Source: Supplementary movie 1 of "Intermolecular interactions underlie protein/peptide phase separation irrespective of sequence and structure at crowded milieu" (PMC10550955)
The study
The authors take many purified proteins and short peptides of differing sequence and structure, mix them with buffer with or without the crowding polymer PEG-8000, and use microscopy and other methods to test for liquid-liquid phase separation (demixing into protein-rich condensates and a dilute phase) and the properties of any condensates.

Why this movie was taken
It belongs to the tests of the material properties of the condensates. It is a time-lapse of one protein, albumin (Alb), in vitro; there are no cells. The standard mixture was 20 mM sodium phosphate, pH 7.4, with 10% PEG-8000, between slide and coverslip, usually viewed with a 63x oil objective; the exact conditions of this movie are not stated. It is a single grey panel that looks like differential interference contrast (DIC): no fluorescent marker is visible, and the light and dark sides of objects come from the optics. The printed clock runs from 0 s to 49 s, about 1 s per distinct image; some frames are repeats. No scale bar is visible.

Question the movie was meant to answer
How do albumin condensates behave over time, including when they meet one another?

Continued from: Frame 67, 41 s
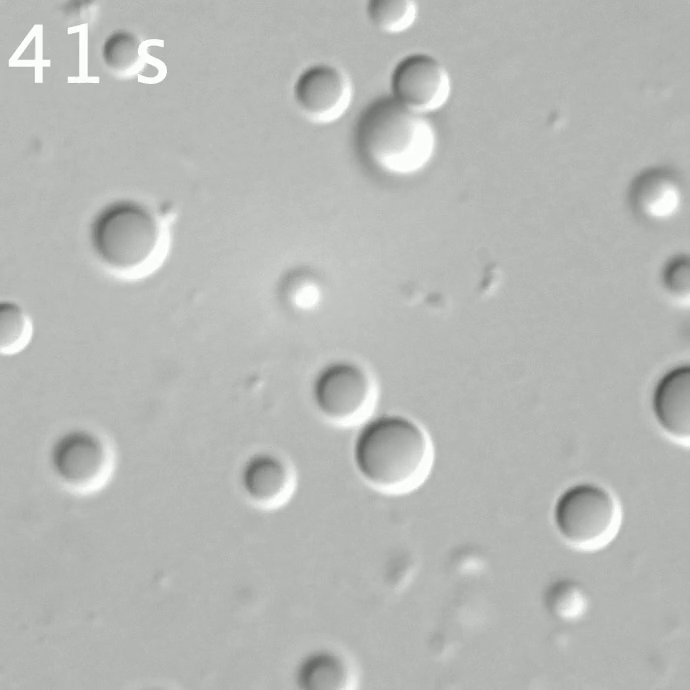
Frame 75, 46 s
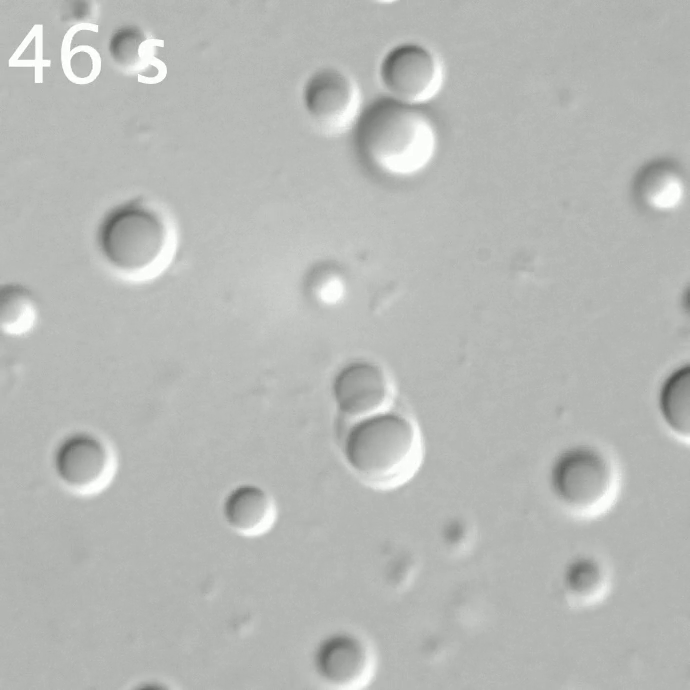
The albumin droplets of the old row are coalescing now, and this time the event falls inside a single image. The upper droplet stays at the edge of the fused one through 45 s, making about seven seconds of apparent contact, both still round. At 46 s the two circles persist faintly, but a larger smooth outline surrounds the lower one and reaches up between them. The image probably blends moments before and after fusion, so the inner contours are not real walls inside the condensate. The new outline is roughly as wide as the summed volumes predict.

This resolves my doubt about a height offset: the droplets could make true contact. The longer wait than at 33 s fits the random timing of film drainage and rupture, whereas the relaxation that follows is again subsecond, as in a fluid.

The mobile droplet has moved around the fixed one's rim with less overlap, so it has not merged; a second droplet approaches the same rim.

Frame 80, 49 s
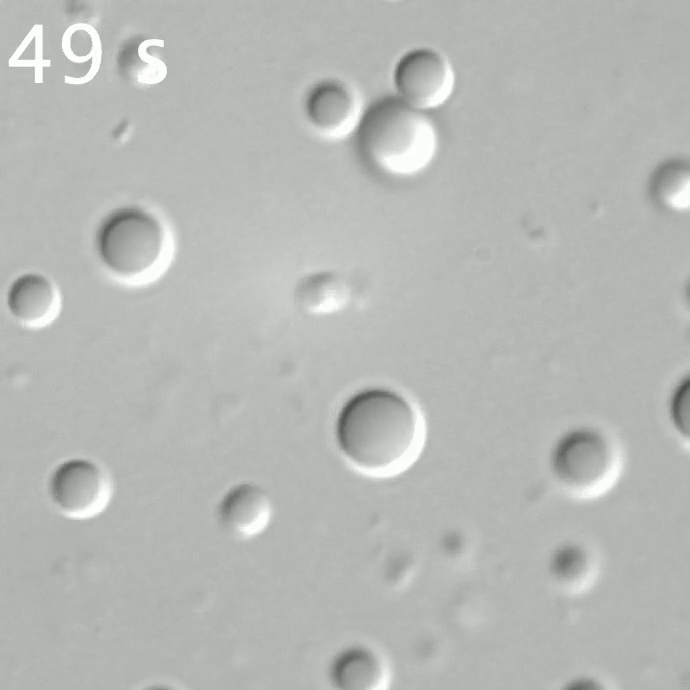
The old row's albumin droplets have finished coalescing. By 47 s they form one round, sharply focused body, and the faint inner circles are gone, confirming that they were a blend of moments and not walls. Three original droplets now share this volume. Its width, roughly a seventh greater than that of the larger parent, is about what adding the volumes predicts, and it stays unchanged to 49 s. Relaxation within about a second, after a long wait in contact, again suggests that film rupture limits fusion, not flow inside the condensate.

Two droplets still flank the fixed one, unmerged. They are dark-centred and it is bright-centred, so height offsets probably prevent contact. The tiny irregular body shifts along the left-hand large droplet's rim and is no longer visible at 49 s; it may have been engulfed or drifted off. A lone, defocused small droplet above the old row looks stretched at 49 s, probably from motion during exposure and not fusion; the row's own small droplet stays round and apart.

Overall, these condensates behave as liquids that coarsen by diffusion, chance contact and coalescence.

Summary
Albumin, a folded soluble protein, has demixed without cells or partner molecules into dense condensates within a protein-poor phase. PEG-8000, if present as in the standard mixture, probably drives this by crowding. Interfacial tension keeps nearly all the condensates round, while Brownian motion moves them independently, sideways and in depth, with no shared drift. From 0 to 14 s most encounters ended in passing or parting: the upper-right pair overlapped at 10 s and re-emerged intact at 11 s. A small droplet probably fused with the large one at the far right at 7-8 s, and another pair at the lower left by 15 s; neither small partner reappeared, and the survivors were wider by about a twentieth and a tenth.

Two row droplets met in focus at 29 s, stayed round through 32 s and were one larger sphere by 33 s. The far-right droplet probably took in a second small partner by 38 s. The row's upper droplet reached the 33 s product at 38 s and joined it at 46-47 s. Coarsening thus proceeded by diffusion, contact, probable film drainage and rapid relaxation. The large droplet above the row never moved, suggesting attachment to the glass.

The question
When albumin condensates meet, they can coalesce and become round again within about a second, so they behave as liquids. The movie answers this clearly in kind but only partly in numbers. The best evidence is 32-33 s and 45-47 s: each pair is replaced by one smooth droplet whose width agrees within a few percent with adding the two volumes, still round and seamless at 36 s and 49 s respectively. The events at 7-8, 15 and 38 s are supportive but less certain. Many encounters produced no fusion, often because of height differences. No neck was resolved, so viscosity and interfacial tension cannot be extracted. Only 49 s of one sample is shown, so later gelling remains untested. Fluidity need not hold in every mixture: in another study, bovine albumin with PEG-8000 fused and rounded in 100 mM phosphate but stayed irregular and unfused in 1 mM, and only arrested condensates formed below 20% PEG [PMC13625746].

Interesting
1. Contact precedes fusion by about three seconds in the row's first pair and seven to eight in its second, but only one to two at the far right by 38 s, while relaxation is much faster. Film drainage, or repulsion between net-negative albumin surfaces, may limit coarsening. I am moderately confident in the delay, since height offsets can mimic contact, but unsure of its cause. Fast confocal imaging or optical tweezers, with salt and pH varied, would test it.

2. Isolated droplets, such as the large one at the left, change in width by only about 3% between 0 and 49 s, no more than focus shifts alone could produce. Exchange through the dilute phase may be slow, or the phases near equilibrium, leaving coalescence to dominate coarsening. Confidence is moderate over this short period; hours of size tracking plus FRAP on labelled albumin would separate these.

3. The immobile droplet keeps a circular outline while others wander. It may be pinned by local adhesion to the glass without spreading widely, but a top view cannot give its contact angle, so confidence is low. Side-view or z-stack imaging on differently coated glass would test wetting.

